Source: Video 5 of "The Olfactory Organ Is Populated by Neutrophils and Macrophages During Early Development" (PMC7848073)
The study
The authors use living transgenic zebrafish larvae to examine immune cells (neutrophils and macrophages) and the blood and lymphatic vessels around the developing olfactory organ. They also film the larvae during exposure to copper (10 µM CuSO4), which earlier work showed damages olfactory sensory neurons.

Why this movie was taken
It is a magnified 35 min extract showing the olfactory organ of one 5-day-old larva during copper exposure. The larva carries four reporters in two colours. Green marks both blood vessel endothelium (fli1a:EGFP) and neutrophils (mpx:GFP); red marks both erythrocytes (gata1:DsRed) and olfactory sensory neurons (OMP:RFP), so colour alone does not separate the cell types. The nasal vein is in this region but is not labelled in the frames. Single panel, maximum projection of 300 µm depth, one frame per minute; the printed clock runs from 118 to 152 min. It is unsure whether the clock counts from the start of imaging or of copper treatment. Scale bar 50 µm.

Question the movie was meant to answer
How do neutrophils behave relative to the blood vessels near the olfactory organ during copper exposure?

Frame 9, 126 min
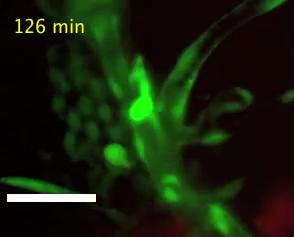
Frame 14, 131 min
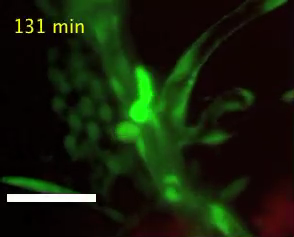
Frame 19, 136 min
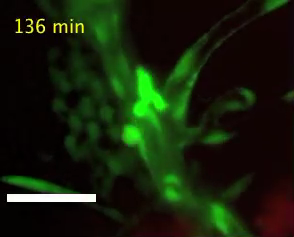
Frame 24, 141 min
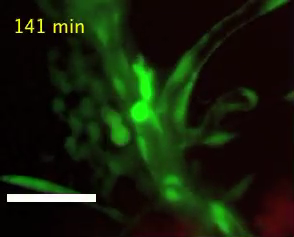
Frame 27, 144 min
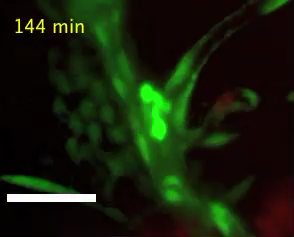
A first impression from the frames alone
The bright neutrophil's front extends past the labelled vessel into the crotch and is later withdrawn: possible aborted exit. Seen: at 126-129 min the front runs up to the trunk's edge, and at 127 min its bent tip lies in the dark gap between trunk and branch, outside both vessel outlines. The bulb stays over the trunk. By 144-146 min the cell has pulled the front back and crawls down the trunk. The summary leaves the cell's position wholly open, but a tip outside the projected outline must be outside those vessels unless an unlabelled or very dim wall is there. Inference: if the bulb was in the lumen, the cell began to cross and then reversed, as reported for reverse transendothelial migration in other systems. A cell that was on the outer wall throughout explains the frames equally well.

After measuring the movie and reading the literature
Neutrophil probes beside a vessel; exit not shown
In one fish, one immune cell paused at a blood-vessel fork, pushed an arm into the dark space beside the vessel and pulled it back; whether it was ever inside the vessel cannot be tested in this flattened movie, and its position beside the vessel just before makes crawling on the outside more likely than a broken-off exit.

What cannot be tested comes first. The movie is a 300 µm projection with vessel and neutrophil both green, so nobody can tell from it whether the cell was inside the vessel or on its outer wall. The sections that would decide are not available. Everything below concerns one cell in one larva.

The sight is real. A bright neutrophil pauses at a vessel fork near the copper-exposed olfactory organ. Its pixels lie in the dark crotch, outside the vessel outlines, in 18 of 18 frames from 126 to 143 min, against 0-2 px in the 6 frames before and 0-3 px in the 5 after. At 127 min the bent tip is 23.8 px, about 13 µm, from any lit vessel. Glow accounts for only 2-3 px at that contour and drift for less than one. The long tip lasts two frames; the front shortens, lengthens at 138-141, and is gone from the gap by 144. That is repeated probing.

The proposed aborted exit needs the cell to begin in the lumen. In 2 of 2 earlier frames, 118 and 119, most of it lies beside the trunk (73-100% across five edge settings), and by 120 it is over the trunk. That favours a cell on the outer wall, about 75%. Three results count against certainty. The step from 119 to 120 is about 25 µm, faster than the speeds plotted in Figure 5F, so identity is inferred from there being only one saturated cell. At 139-140 the cell has a narrow waist, as a crossing cell might, though over the trunk and not at its edge. And a dim vessel under the skin cells cannot be ruled out. I leave aborted exit at about 10%.

Video 4 does not settle it. One neutrophil leaves the trunk for tissue, but others touch it before one goes to the nasal vein, and its starting side is unknown. The exact event repeats in 0 of 1 testable movie.

The authors picture this very moment in Figure 8E and write that neutrophils extend 'feet' into the vasculature; their summary drawing sets neutrophils against the vessel's outside. They do not discuss the tip in the crotch or its withdrawal in the passages read. Elsewhere, mouse neutrophils crawl on the outer side of the endothelium for about 20 min before leaving the wall, and zebrafish neutrophils shuttle to and from vessels.

Verdict: observation confirmed, with repeated probing in place of a single withdrawal; aborted exit not supported; side of the wall, cause and any role of copper untested. What remains new is one timed probe by one cell, of low interest.

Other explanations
1. Aborted exit from the lumen, about 10%. For: bulb over trunk, front outside, waist at 139-140, front withdrawn. Against: the cell was beside the trunk 1-2 min earlier, so it would have to enter, start out and turn back. The decisive test (orthogonal sections) cannot be run. Withdrawing an outward front is not reverse transendothelial migration, which runs tissue to lumen. 2. Outside cell with feet pushed into the vessel (source wording), about 8%: not testable in projection. 3. Tip in a very dim or unlabelled vessel, about 4%: the gap reads 2-4/255 in green; red maximum there is 24-27 without the cell and 44-59 with it (bleed from the bright green), so no separate red cell is seen, though one frame a minute is sparse. 4. Cell at another depth, only overlapping the trunk, about 3%. 5. Drift, glow or splice, <1%.

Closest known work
PMC7848073 (source, opened): the same cell and moment in Figure 8E; new is only the timing and size of the probing. PMC9672103 (opened, passages): nearest behaviour elsewhere; mouse neutrophils crawl abluminally for about 20 min on pericyte processes after crossing the endothelium, then leave through preferred sites. Similar outer-wall stay; differs in species, vessel, labels and in ending in exit. PMC3401556 (opened, passages): zebrafish neutrophils shuttle between wound and vasculature and may enter fli1a:EGFP vessels or travel through tissue; tail wound, no fork. PMC4504024 (opened, passages): true reverse crossing shown with a junction label in mouse, the proof missing here. PMC8167051 and PMC10503216 (abstracts only): crawling beneath endothelium; crawling against flow, so direction does not prove an outside position. What is left as new: one measured, unexplained probe by one cell at a fork.

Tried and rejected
Went against my first version and changed it: (1) Video 4 'moves off and back': one cell is seen leaving the trunk at about 139-144, but at 143-144 other neutrophils touch it, so the one going to the nasal vein at 145-147 may be another; and a cell leaving the vein region could itself have come from the lumen, so Video 4 does not discriminate. (2) 'No waist' was wrong: there is one at 139-140. (3) The contaminated 'mid' background was withdrawn. (4) The spill at 149-151 was dropped as too close to glow. (5) Erythrocyte flow past the held cell cannot be tested: green bleeds into red. Also failed: registering to Video 4 (best match 0.55, inconsistent places), and automatic detection in Video 4, which missed cells in several frames. Abstract searches found no paper on this exact event; that cannot prove absence.

